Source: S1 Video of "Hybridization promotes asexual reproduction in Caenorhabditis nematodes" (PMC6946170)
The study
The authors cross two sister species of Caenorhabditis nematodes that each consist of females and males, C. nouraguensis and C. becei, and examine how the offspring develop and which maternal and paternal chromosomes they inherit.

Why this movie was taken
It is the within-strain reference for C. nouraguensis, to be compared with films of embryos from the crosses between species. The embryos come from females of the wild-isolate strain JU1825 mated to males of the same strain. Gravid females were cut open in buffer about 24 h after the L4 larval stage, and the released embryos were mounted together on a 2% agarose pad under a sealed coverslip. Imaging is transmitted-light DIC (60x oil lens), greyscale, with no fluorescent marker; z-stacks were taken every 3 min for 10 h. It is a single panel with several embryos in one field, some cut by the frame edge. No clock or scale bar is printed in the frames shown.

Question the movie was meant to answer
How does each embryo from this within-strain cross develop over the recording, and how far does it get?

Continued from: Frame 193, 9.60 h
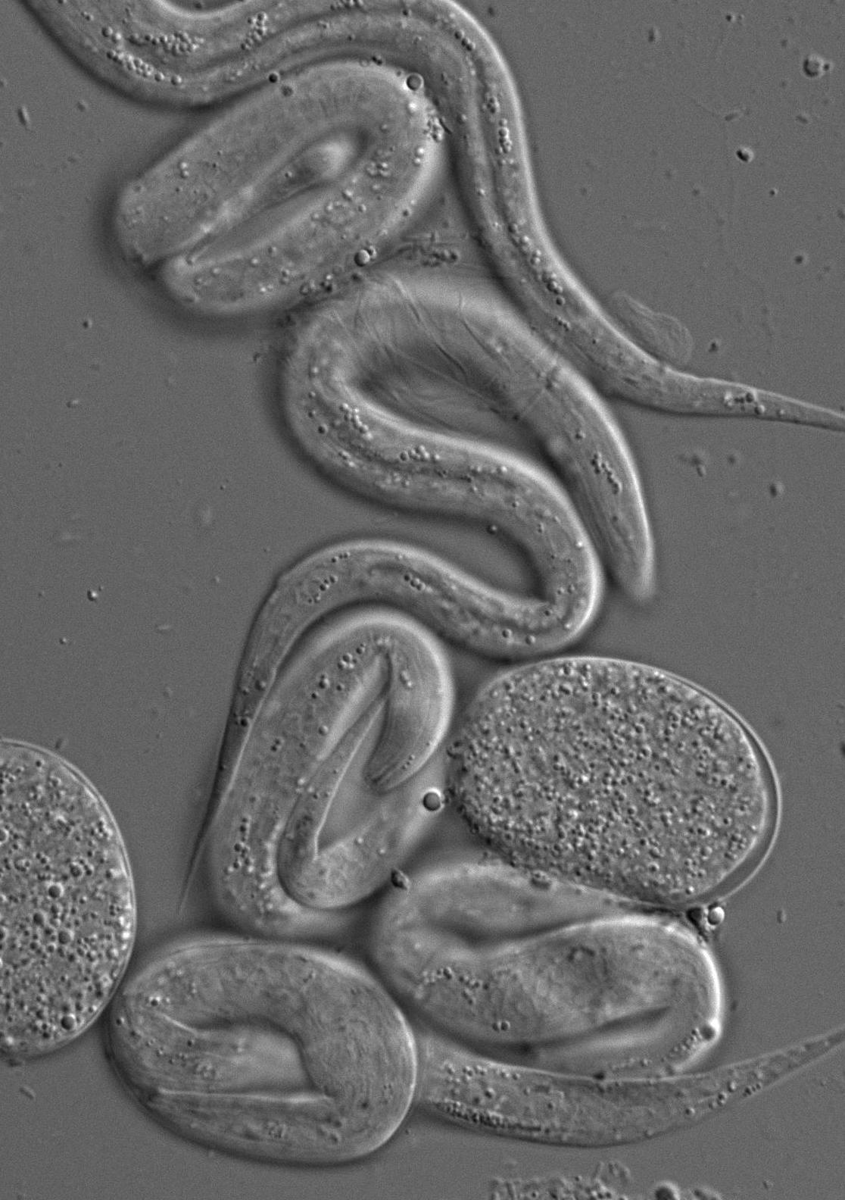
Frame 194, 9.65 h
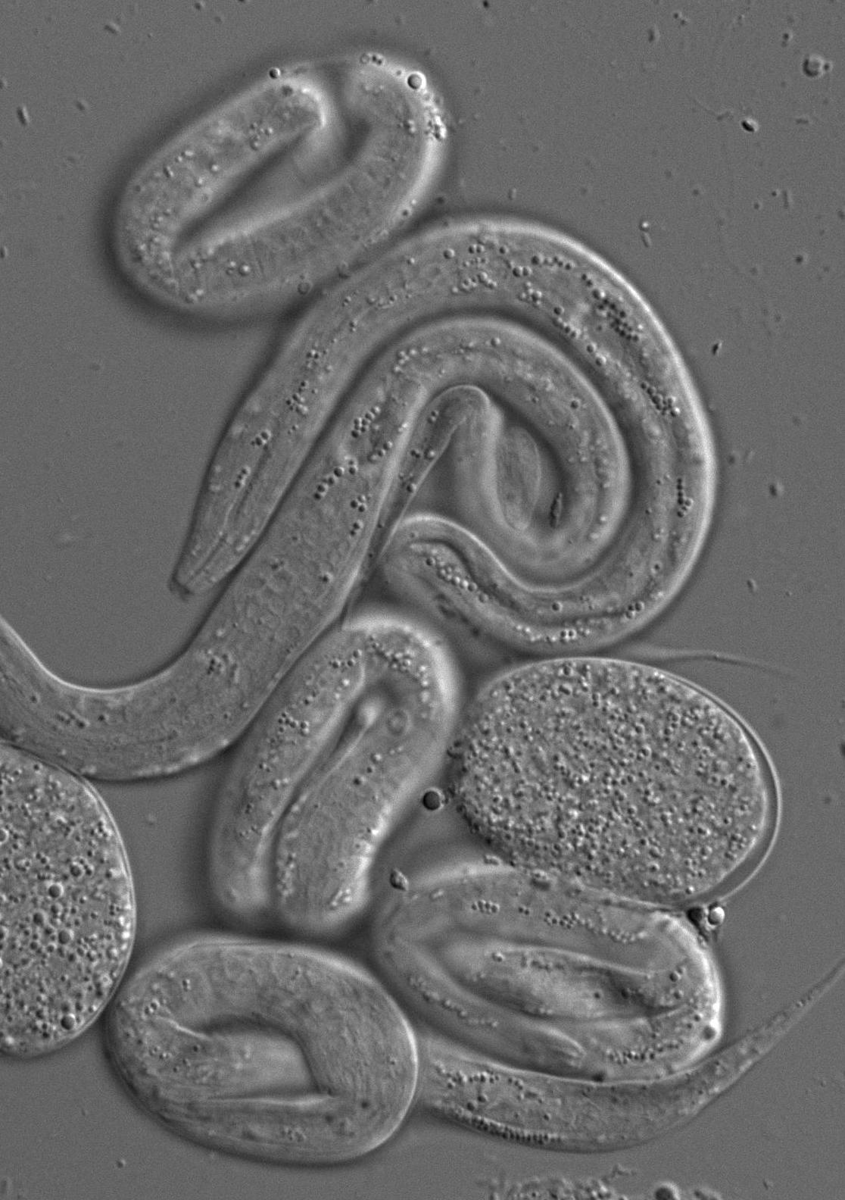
The two free larvae have come back together, so the separation I described at 9.60 h was temporary. Their trunks now nest in one tight spiral, and the topmost embryo lies clear of both. One larva shows its blunt head, with paired mouth-lining walls at the tip, outside the spiral, and its trunk sweeps round the other animal. The second has its front beyond the frame and its tapering tail doubled back inside the coil. The departing larva probably reversed or turned back, but at 3 min spacing the two cannot be matched safely to their earlier selves.

The creased sheets across the head region are no longer visible there, so that larva may have slipped free. A thin oval sheet inside the spiral is probably a shell remnant.

The lowest animal barely changes its coiled front and only lifts its tail, suggesting a pause in its escape. The other three embryos refold but remain enclosed, and the granular eggs stay uncleaved.

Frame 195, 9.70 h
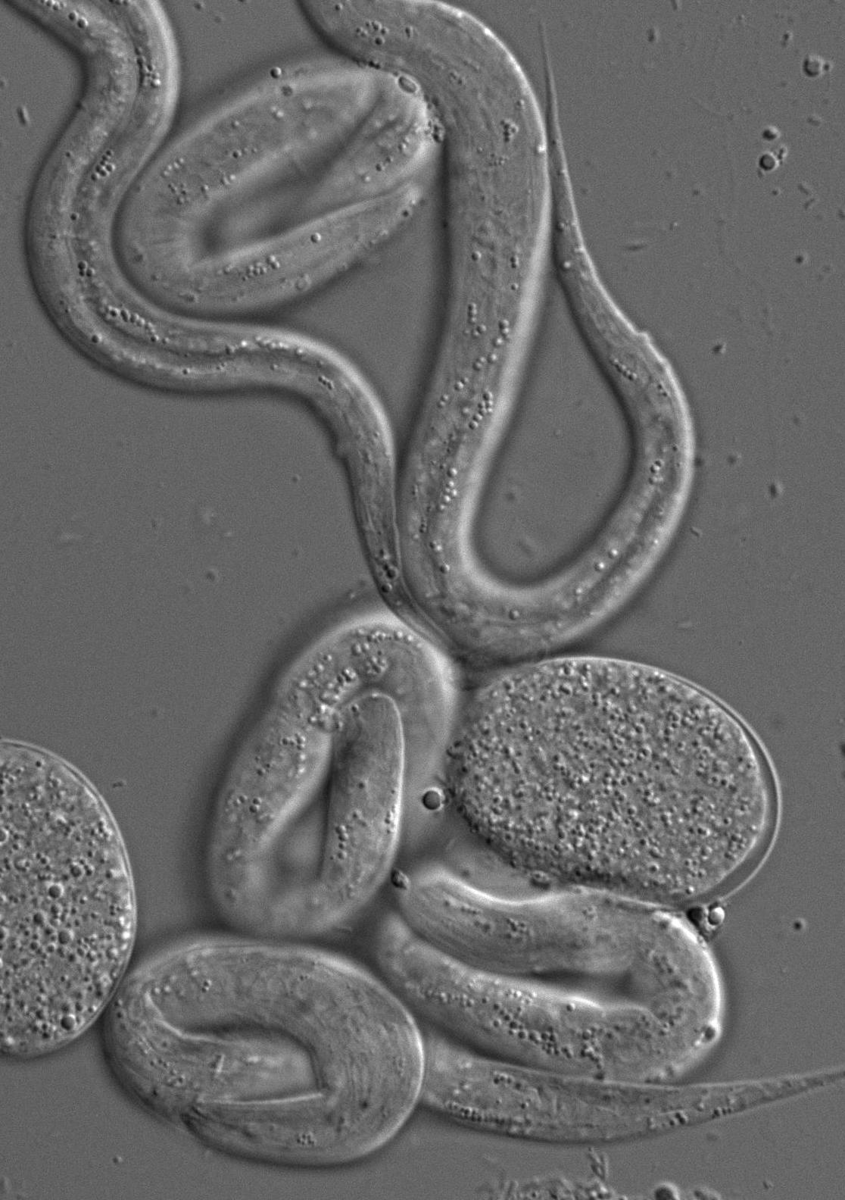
The two free larvae have uncoiled and are now stretched out in the same direction, away from the other embryos, so their tight spiral was a brief posture. Both fronts lie beyond the frame, one trunk bending around the topmost embryo and the other passing along its opposite side. The second trunk turns back beside the granular egg before ending in a whip-like tail. Body-wall muscle probably drove this by alternating dorsal and ventral bends, although the path between frames was not captured.

Each larva shows a small notch in its outline where the body narrows toward the tail. This is probably the anus, implying that the hindgut opens to the outside. The oval sheet is gone from the space they vacated, so it was carried off or left the focal plane.

The lowest animal lowers its free tail but keeps its front coiled at the shell site, prolonging its pause. The other three embryos refold without clearly emerging, and the granular eggs remain uncleaved.

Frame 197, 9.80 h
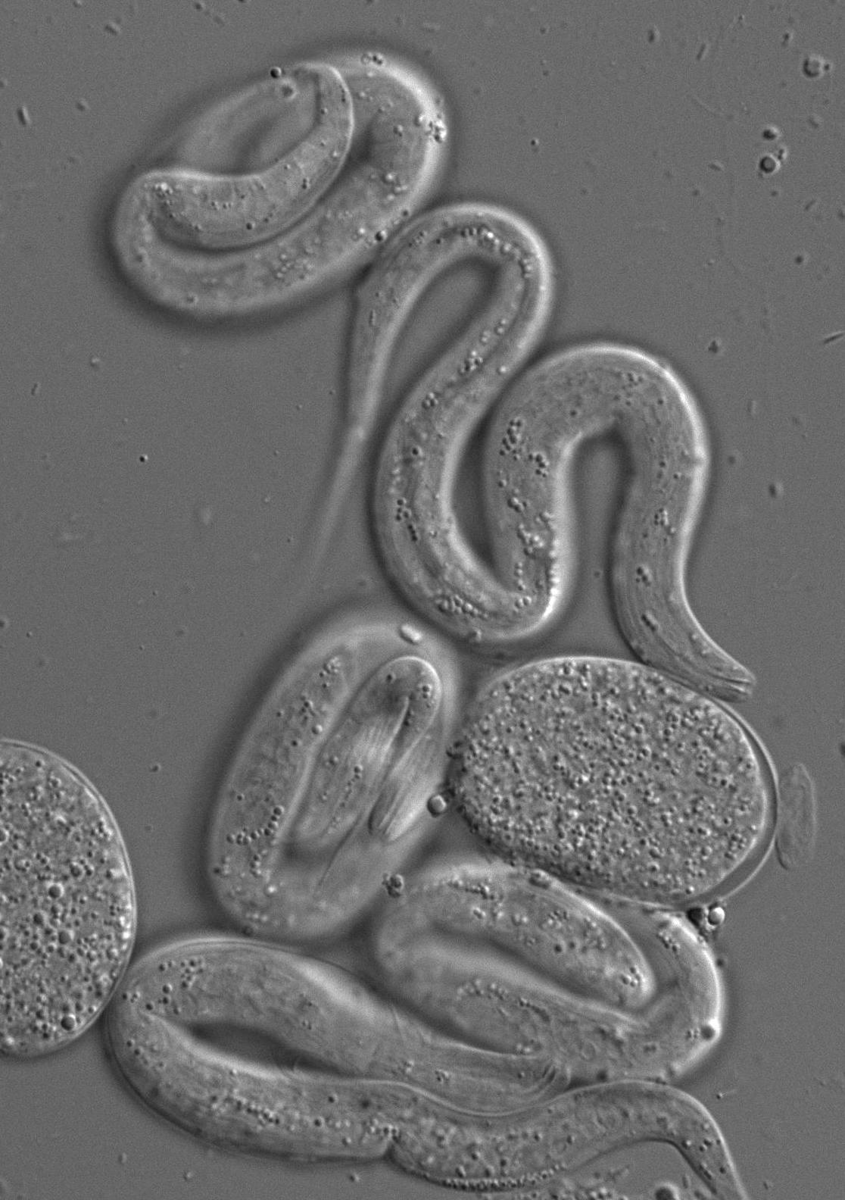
One first-stage larva has now crawled out of the field, head first as far as can be inferred, since its front was already beyond the frame at 9.70 h and the whole body is gone by 9.75 h. The other backed up or turned: at 9.75 h its head lies beside the topmost embryo, then it reverses orientation by 9.80 h, when its mouth-lined head reaches the granular egg. Its S-shaped bends imply that separate body regions can contract opposite muscles at once.

The lowest animal has resumed its escape. By 9.75 h its front doubles across the old shell margin, leaving a thin, partly vacated outline; by 9.80 h its lined, tapering probable head projects past it, so mainly its mid-body remains at the shell site.

A thin oval sheet lies near the free larva's head in both positions. It is only about a third of a shell's length, so it could be a shell fragment but not a whole shell, and nothing shows whether the larva moved it. The other three embryos refold but remain enclosed; the granular eggs are uncleaved.

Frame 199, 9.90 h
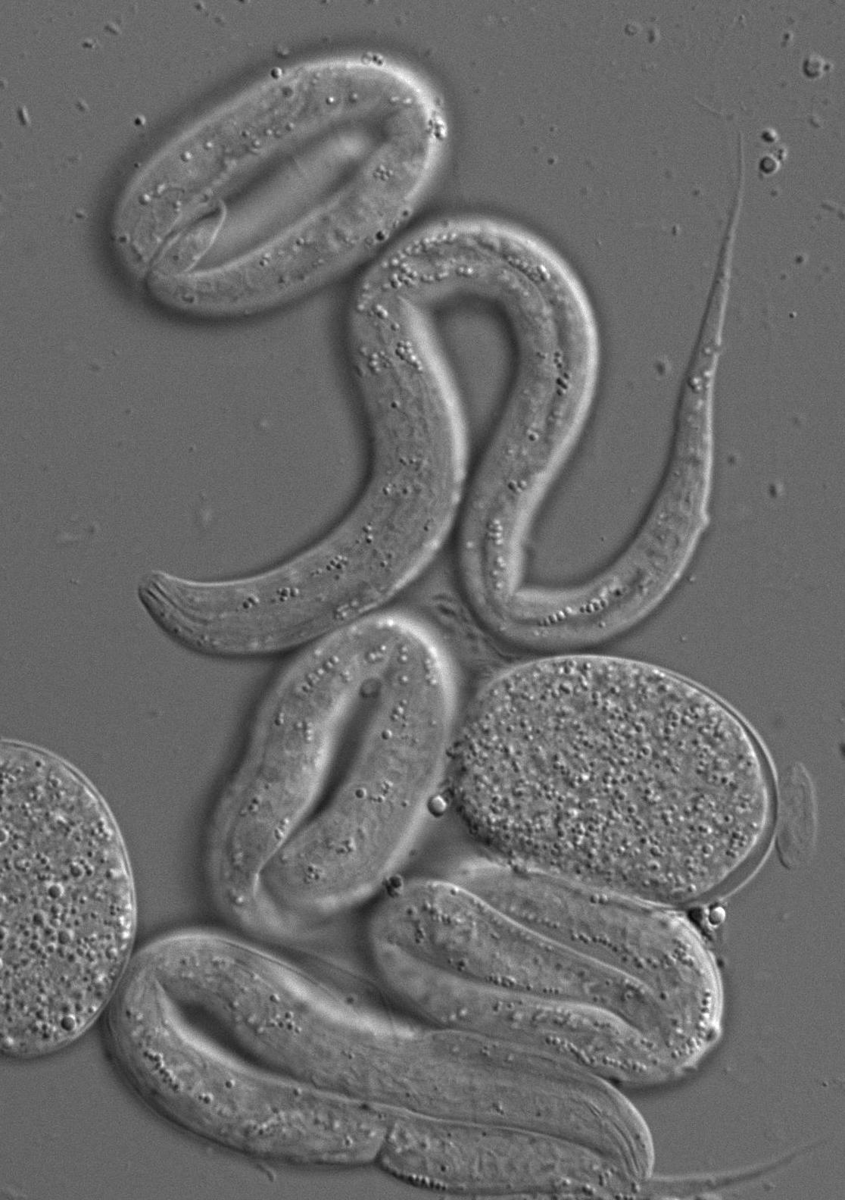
The remaining free larva has turned again and is now crawling forward. Its head leaves the granular egg and lies above the middle embryo by 9.85 h, with its tail past the frame edge. By 9.90 h the mouth-lined head has advanced beyond that embryo and drawn the whip-like tail into view, while the main body bend stays near the topmost embryo. This fits a trunk following its head's path as contraction waves pass backward along it. The oval sheet stays beside the granular egg as the larva leaves, so it is not attached to the animal.

The lowest animal keeps its gain: its broad front, with lengthwise lines fitting pharynx, is well outside and bends over its own emerged hind trunk. That trunk is sharply notched at the same place throughout, probably where the shell rim pinches it; its mid-body remains held.

The other three embryos refold without clearly emerging, and the granular eggs remain uncleaved.

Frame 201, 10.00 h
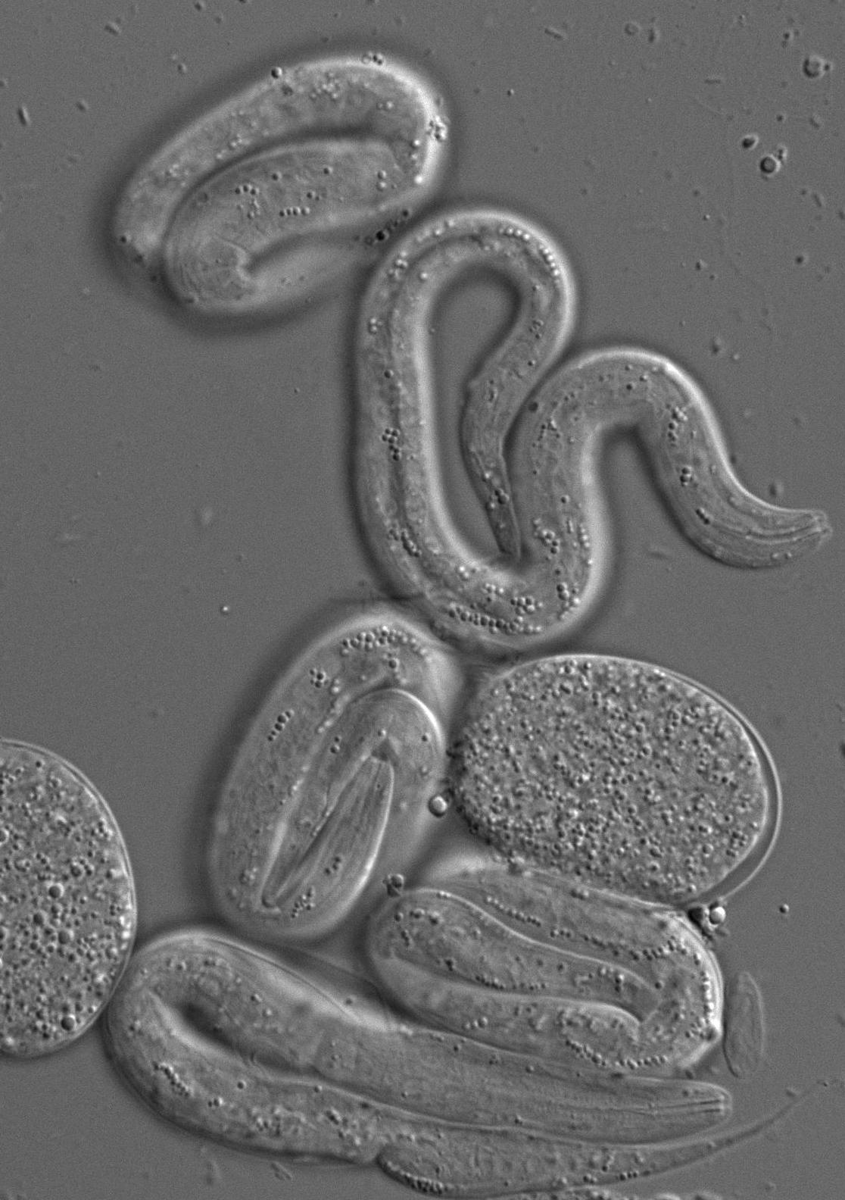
The free larva makes a sharp turn and reverses its heading. By 9.95 h its body has doubled into a deep C, with the head out of focus near the old shells and the whip-like tail beside them. By 10.00 h its mouth-lined head points the opposite way, past the granular egg. This resembles the omega turn of *C. elegans*, in which strong one-sided muscle contraction brings the head back toward the tail.

The lowest animal straightens its front and pushes it further out, showing mouth lining and probable pharynx, but its mid-body still lies at the shell site. The oval sheet shifts beside the lower neighbour without visible contact from a larva, so it is loose, perhaps carried by fluid.

The other three embryos end enclosed; the middle and topmost ones still refold. All six cleaving embryos thus built moving worms: two hatched fully and one partly. The granular eggs never cleaved, and their cause of failure is unresolved.

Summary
Six embryos start as asynchronous cleavage stages, dividing maternal cytoplasm into smaller cells without growth until about 3.75 h. Epidermal cells then begin shaping the body: the second and third embryos of the upper chain pattern or bend first, and all six are folding by 5.00 h. In *C. elegans*, this squeeze comes from actomyosin and circumferential actin in the epidermis, and normally needs embryonic transcription.

From about 5.4 h the leaders change posture rapidly, so body-wall muscle has probably joined the epidermis; the two lowest embryos follow from about 5.7 h, and the topmost and middle from about 6.35 to 6.4 h. All six pass two-fold and become long, coiling worms by 8.75 h. The two leaders emerge at 9.05 h (third embryo) and 9.15 h (second) and crawl with alternating, probably neurally controlled bends; one leaves the field by 9.75 h. The lowest animal emerges tail first from 9.40 h, but its mid-body is still at the shell site at 10.00 h. Three siblings remain enclosed, two of them visibly still moving. Two granular eggs never cleave.

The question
The movie answers clearly for the six cleaving embryos: none arrests, and all become muscular worms. Two hatch as crawling larvae and a third partly hatches. The 0.00 h frame shows cleavage, 6.25 h shows two-fold bodies, 9.25 h shows free larvae and 10.00 h shows the endpoint.

It answers only partly for the whole field. Recording stops before three embryos could be seen to hatch, and their continued development suggests lateness rather than failure. The two granular eggs do not develop, but without knowing whether they were fertilised they cannot be scored as embryonic deaths; the caption of the companion *C. becei* film says that dissection and mounting can arrest embryos at about the one-cell stage. One brood sample also cannot give a viability rate, although other work reports many viable progeny from JU1825 crossed within the strain (PMC5345712). DIC cannot show which parental chromosomes were inherited.

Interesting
1. Hatching does not simply follow movement onset. The two leaders and the lowest animal began to emerge about 3.6 to 3.75 h after visible movement (near 5.4 to 5.45 h, and 5.7 h). The lower neighbour also moved from about 5.7 h yet was still enclosed at 10.00 h, at least 4.3 h later. So a fixed timer from muscle activation is not enough by itself; shell weakening or each embryo's own rate may matter. Confidence is low with four animals; faster imaging of many embryos, with muscle calcium reporters and altered temperature, would test it.

2. One animal emerges tail first and stalls, its trunk notched where a shell rim probably pinches it. The opening may form wherever protease-softened shell meets pressure, then be too narrow. The tail-first exit is clear, but the cause is a guess. Labelled shells and counts of exit end and delay would help.

3. The granular eggs never cleave, and their granules hold almost the same arrangement from the first frames, so they were probably inert before filming. The complete one already has a gap beneath its envelope at 0.00 h. They may be unfertilised oocytes or zygotes arrested before mitosis, perhaps by dissection, and I cannot choose; in *C. elegans*, shell-defective embryos are easily confused with unfertilised oocytes (PMC1635065). DNA staining for polar bodies and sperm chromatin, plus a chitin stain for eggshell, would distinguish them.

